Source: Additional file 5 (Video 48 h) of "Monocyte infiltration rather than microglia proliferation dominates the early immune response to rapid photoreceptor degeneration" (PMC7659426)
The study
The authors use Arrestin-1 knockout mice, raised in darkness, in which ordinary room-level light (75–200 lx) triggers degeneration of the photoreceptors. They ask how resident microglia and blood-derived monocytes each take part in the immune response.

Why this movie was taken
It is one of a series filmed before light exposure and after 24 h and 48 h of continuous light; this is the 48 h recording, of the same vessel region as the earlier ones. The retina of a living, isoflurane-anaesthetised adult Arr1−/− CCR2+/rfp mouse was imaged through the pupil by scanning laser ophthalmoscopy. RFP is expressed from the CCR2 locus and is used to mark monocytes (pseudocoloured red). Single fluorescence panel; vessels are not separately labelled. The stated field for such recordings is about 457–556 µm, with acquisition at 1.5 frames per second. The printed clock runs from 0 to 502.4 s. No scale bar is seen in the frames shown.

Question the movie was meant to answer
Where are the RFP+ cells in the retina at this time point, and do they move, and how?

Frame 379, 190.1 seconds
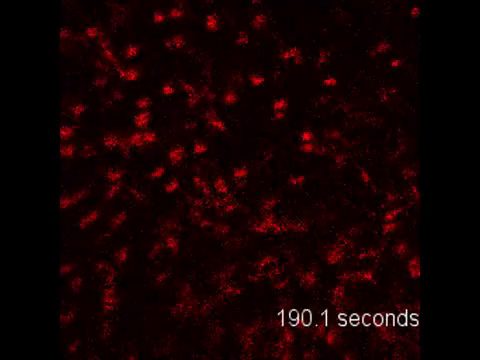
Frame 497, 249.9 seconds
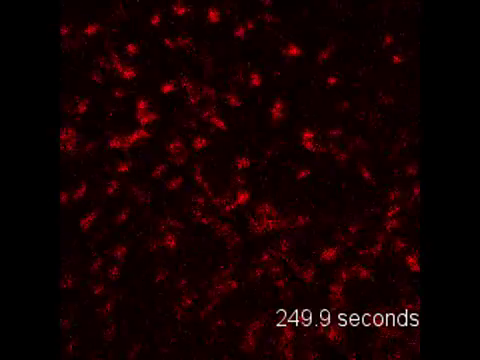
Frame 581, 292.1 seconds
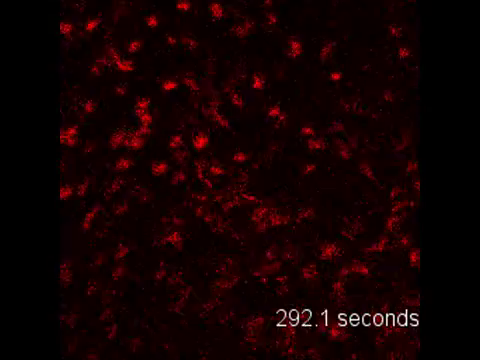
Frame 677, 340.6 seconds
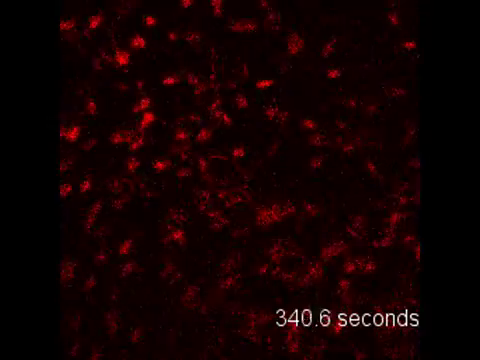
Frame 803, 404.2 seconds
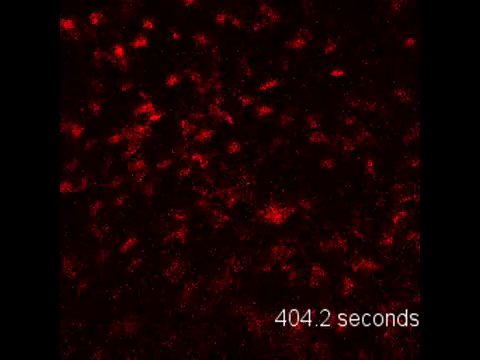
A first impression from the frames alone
A repeated braking site that spreads sideways, dims, and brightens again: candidate adhesion or exit hotspot. Seen: rolling cells slow to a few µm/s beside this cluster at about 134-145, 423-430 and 454-461 s. During the first slowing (142.9 s) the cluster lengthens to one side. By 172-215 s it is dimmer, with a broad lateral tail. It is compact and bright again around 386-404 s, near the traffic peak. Inference: one spot may capture cells and release or discharge them sideways, so cluster size would reflect a balance of arrest and departure. Known: leukocyte exit from venules in other tissues is concentrated at hotspots. A branch mouth or a physical obstruction fits as well, and no wall crossing is resolved.

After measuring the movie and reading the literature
Some monocytes slow at one vein spot
In one retinal vein of one mouse, immune cells rolling along the wall slowed 9 times in 8 minutes just before a bright spot, though they also slowed at the vessel's entry into the picture; the spot dimmed when a cell rolled off downstream and looked brightest when cells lay over it, with no sign that cells left sideways.

The test that mattered most went partly against the idea: rollers also slow elsewhere. Of 20 distinct slow passages, 11 lie away from the cluster, and the vessel entrance slows cells at an indistinguishable rate (4 in 40 px against 9 in 55 px, p=0.58). Tests for wall crossing, depth and branching cannot be run on this single-colour projection.

What is real is a local excess. After removing about 10 px of drift, the fast-fluctuation map draws one vessel passing 5 px from the cluster, as in Fig. 2c. Along it, cells move typically 16–20 px per frame, less just before the cluster, and recover beyond it. Nine of 20 slow passages, and 6 of 15 lasting at least 3 s, fall in the 55 px before the cluster, 14% of the path (p=0.001 and 0.014, site chosen post hoc; shuffled mean 0.6). The automatic tracker is weak support: 8 of 30 slow cells with loose criteria (p=0.20 against shuffled frames), 5 of 12 with strict ones (p=0.03, uncorrected), and its paired slowing is reproduced by shuffling.

The intensity history has simpler causes. The lateral arms were there from the first seconds, without a lasting step at 133–148 s. The dimming is a single event: at 169–177 s a bright body rolls off downstream and the core falls from about 145 to 92, while static neighbours hold. That unmasks the arms. Both brightest late peaks, 378–387 and 460 s, are rollers over the spot; the core falls back as bodies appear downstream. A modest core rise remains after 400 s, so some retention or compaction is possible, though the wider signal shows no sustained rise. One off-vessel cell creeps inward at about 12 µm/min and merges in projection.

So, seen: uneven slowing, one downstream departure, two transits. Untested: stickier endothelium, contact with adherent cells, a branch, or a cluster at another depth. Braking recurs after the bright cell left, so that cell alone is not the cause. The exit-hotspot reading is not supported.

The 24 h and 0 h movies give no test of this site. The paper already reports cells pausing and detaching; Figs 2, 3, 7, S1 and Table S1 show no site analysis. Shared exit sites with resolved wall crossing are known in cremaster, and rolling in retinal veins is known. What remains is small: one stretch of one vein, in one animal, with a post hoc excess of pauses.

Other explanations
The causes of slowing (1, 2 and local adhesion) and of the intensity changes (3, 4) are not mutually exclusive.

1) Exit hotspot with sideways discharge, about 0.05. For: repeated slowing, lateral arms. Against: arms pre-exist; the 1 departure seen runs along the vessel; no outward body was seen; the 1 off-vessel cell followed moves inward. A slow exit below resolution is not excluded.

2) Obstruction, narrowing or branch mouth slowing cells, about 0.35 (local adhesion or contact with adherent cells about 0.5). For: residual cluster remains after 177 s; the fluctuation track is narrower just past the site (9–12 px at 320–340 against 18–28 at 260–300, a noisy measure). Against: no branch or narrowing resolved in Fig. 2c.

3) Focus, fading or drift as main cause of dimming and brightening, about 0.1. For: drift is real, and one neighbour does fade (71 to 48). Against: the 172 s step is abrupt while the static network reads 57, 55, 55, 52 and a left control cell 111, 106, 99, 103.

4) Projection: vein and cluster at different depths, about 0.4. Fits the additive peaks; would not explain the slowing.

5) Uneven slowing with no special site, about 0.3. For: 11 of 20 passages elsewhere, entrance rate alike. Against: 9 of 20 in 14% of the path.

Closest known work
Nearest: PMC7659426 (source, opened): same movie; pausing and detaching already reported. Left as new: only that 9 of 20 slow passages fall in one 55-px stretch, in one vessel.
PMC6456621 (opened, passages): neutrophils in inflamed cremaster vessels enter and leave the wall at shared hotspots; wall crossing resolved there, not here.
PMC10407253 (opened, passages): primary adhered neutrophils promote secondary adhesion on endothelial cells; a possible mechanism, untested here.
PMC2569143 (opened, passages): rolling along major retinal veins in mouse uveitis, counted at one fixed distance.
PMC12283074 (opened, passages): no rolling in retinal vessels near a focal laser lesion; a contrast.
PMC9827561 (not opened, search opening only): uneven ICAM-1 sets transmigration hotspots.

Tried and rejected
Fixed-box photometry: drift. Tracker speeds by zone and paired test: shuffled frames reproduce the pairing, and zone counts against the null are p=0.20 (loose) and 0.03 (strict). First slow-line detector counted one roller many times; fixed by streaks and then by passages merged within 6 s. Core peaks as captured arrivals: the peaks fall as rollers leave, though a modest rise stays. Vessel width from fluctuation: noisy. Matching the site to 24 h by vessel shape: different scale, no certain landmark. An earlier wording that rollers 'often' slow here was withdrawn for counts.

